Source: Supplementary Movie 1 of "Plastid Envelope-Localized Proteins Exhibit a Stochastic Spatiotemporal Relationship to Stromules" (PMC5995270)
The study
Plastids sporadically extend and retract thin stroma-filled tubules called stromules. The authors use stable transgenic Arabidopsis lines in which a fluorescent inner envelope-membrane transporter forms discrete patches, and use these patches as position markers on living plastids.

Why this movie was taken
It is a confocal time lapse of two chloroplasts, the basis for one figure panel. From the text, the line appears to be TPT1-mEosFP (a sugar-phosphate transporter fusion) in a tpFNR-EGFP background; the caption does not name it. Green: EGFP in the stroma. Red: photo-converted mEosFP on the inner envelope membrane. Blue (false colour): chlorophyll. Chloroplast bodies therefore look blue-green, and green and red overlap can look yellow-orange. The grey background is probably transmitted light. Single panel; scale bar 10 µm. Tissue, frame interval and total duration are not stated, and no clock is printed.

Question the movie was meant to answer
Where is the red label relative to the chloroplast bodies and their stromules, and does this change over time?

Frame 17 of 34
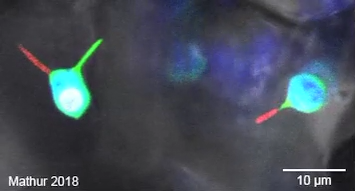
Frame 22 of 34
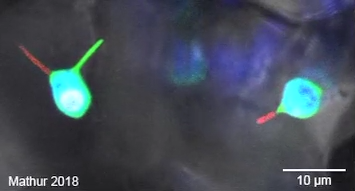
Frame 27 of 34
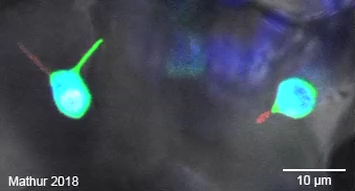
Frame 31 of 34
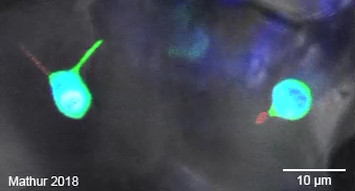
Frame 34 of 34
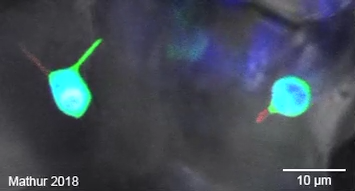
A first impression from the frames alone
The transporter domain shortens with its tubule but keeps a sharp inner boundary and does not visibly spill into the neck. Seen: the segment falls from about 4.2 to 2.3 µm as the body approaches a nearly fixed tip. The mEosFP/EGFP boundary stays abrupt, and the neck persists as a cone without distinct mEosFP. Inference: if the inner envelope were one freely mixing fluid membrane, the transporter should spread or flow into the neck. A self-associating domain, a diffusion barrier at the neck, or a cohesive membrane stack that compacts could explain its absence. Bleaching and strong EGFP could hide dilute transporter escaping the domain.

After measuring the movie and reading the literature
A transporter patch shortens but stays sharply edged
As one thin chloroplast tubule pulls back, the patch of labelled transporter at its tip shortens by almost half and keeps a sharp edge, as expected if the over-produced protein clumps together, but the movie cannot show whether some of it leaks away into the chloroplast body.

The decisive tests, half-patch photoconversion and protein mobility, do not exist for this material, and a bleach-corrected protein budget failed. What follows rests on two patches, one here and one in Video 3.

The right chloroplast carries a red distal segment joined to its body by a green neck. The tip stays within two pixels while the body moves about 3.4 µm towards it. The segment shortens from 4.24 µm (frames 1-13) to 2.39 µm (frames 30-34), starting near frame 14. Its inner edge remains nearly as sharp as its free tip, 0.46 against 0.36 µm. Two corrections are needed. The neck shortens almost in proportion, 2.27 to 1.48 µm. And it is not demonstrably free of red: its red is above that of the patch-free stromule, which grey overlay, blur or compression may explain.

A spill estimate was added. Had the lost patch area entered the neck, neck red should have risen by about 68 units; it fell from 57 to 37. Spread over the body it would add about 3 units, far below the drift. So piling-up in the neck is disfavoured, while loss into the body is untestable here. The stationary stromule cannot serve as a bleach reference: red is clipped early, there is a step at frames 24-25, and the 'corrected' total rises impossibly.

In Video 3 one patch falls to 0.46 of its length while widening 1.66-fold, so projected size falls only to 0.77, though later to 0.64, and a green dot stays distinct at its end. Video 4, which I had taken by eye as a repeat, does not shorten clearly when measured. Sharp red/green boundaries themselves are visible in all three other movies, often far from a neck, which argues against a neck barrier.

The best explanation is a cohesive aggregate or self-associated membrane domain, deformed passively. The cause is inferred. It is close to the authors' view: they call the patches over-expression artefacts, citing zippering, mEosFP aggregation and membrane proliferation. Figure 2F marks this green neck, Figure 3A reports patch-size change on retraction, and Figure 1C shows TPT1 patches beside diffuse GPT1-EGFP. Their 2023 paper says such patches stretch along extended stromules. I found no measurement of edge retention or compaction in what I read of either.

So this is a measured new case of a known kind. Because the label is an acknowledged artefact, and many chloroplasts show diffuse transporter, it says little about fluidity of the native inner envelope. Raw unsaturated data and half-patch photoconversion would decide it.

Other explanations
1. Diffusion barrier at the neck (about 5%). For: the boundary lies near the neck here. Against: boundaries occur mid-tubule, at tips and between patches, and round patches sit on plastid bodies.
2. Some protein leaves, dilutes into the body and goes unseen (about 35%, as a contribution compatible with cohesion). For: diffuse label is common in transporter lines; the expected body rise of about 3 units is below the drift; Video 3's projected area does fall. Against: nothing measured excludes it; only piling-up in the neck is disfavoured.
3. Apparent shortening from tilt, focus loss or threshold (about 5%). Against: the tip is fixed and the body visibly approaches; half-maximum edges are used; shortening begins before the large fade. One plane only, so tilt is not fully excluded.
4. Sharpness made partly by display clipping or contrast stretching (about 20%, as a contribution). Against: most late, unclipped frames are still abrupt.
5. Ordered membrane stack rather than protein cluster: not separable here, and counted within the best explanation.

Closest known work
Nearest: PMC5995270 (source, opened). Same: sharply bounded patches whose size changes on a retracting stromule, with aggregation offered as cause. Left as new: only the measurement of shortening with a kept edge in two patches, and of widening in one (Video 3).
- PMC10726010 (2023, same group; passages opened). Same: TPT1- and GPT1-mEosFP patches stretch over long regions of extended stromules, unlike BnCLIP1-eGFP punctae that keep their size. Differs: extension rather than retraction; no edge or mixing analysis in the passages read.
- PMC4719081 (2016 review; passages opened). Envelope fusions are 'prone to zippering and clumping', form large patches; over-expressed inner-membrane protein gives multiple membrane layers (citing Breuers 2012, not opened).
- PMC2737311 (passages opened). Over-expressed ER membrane proteins in stacked ER: an analogy and a caution, since such proteins can still diffuse rapidly inside the stacks.
- PMC4307631 (abstract only). Tic20 self-association in vitro; a different protein.

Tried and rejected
- Bleach correction with the stationary red stromule: rejected; the corrected total rises two- to threefold, with clipping early and a step at frames 24-25.
- Widening in the main movie: rejected; the stationary stromule appears to widen too.
- Video 4 as a repeat of shortening: I claimed this by eye, measured it, and withdraw it.
- Red rim around the body as escaped transporter: rejected; rim red is near background and the neck outline also appears in blue.
- Colour-mask neck red/green ratio (0.34-0.40 against 0.06-0.11): it overstates the neck excess because the background is greyer there; core pixels with local backgrounds still show an excess.
- First Video 3 segmentation used a fixed threshold and shrank with fading; repeated relative to the patch's own peak.

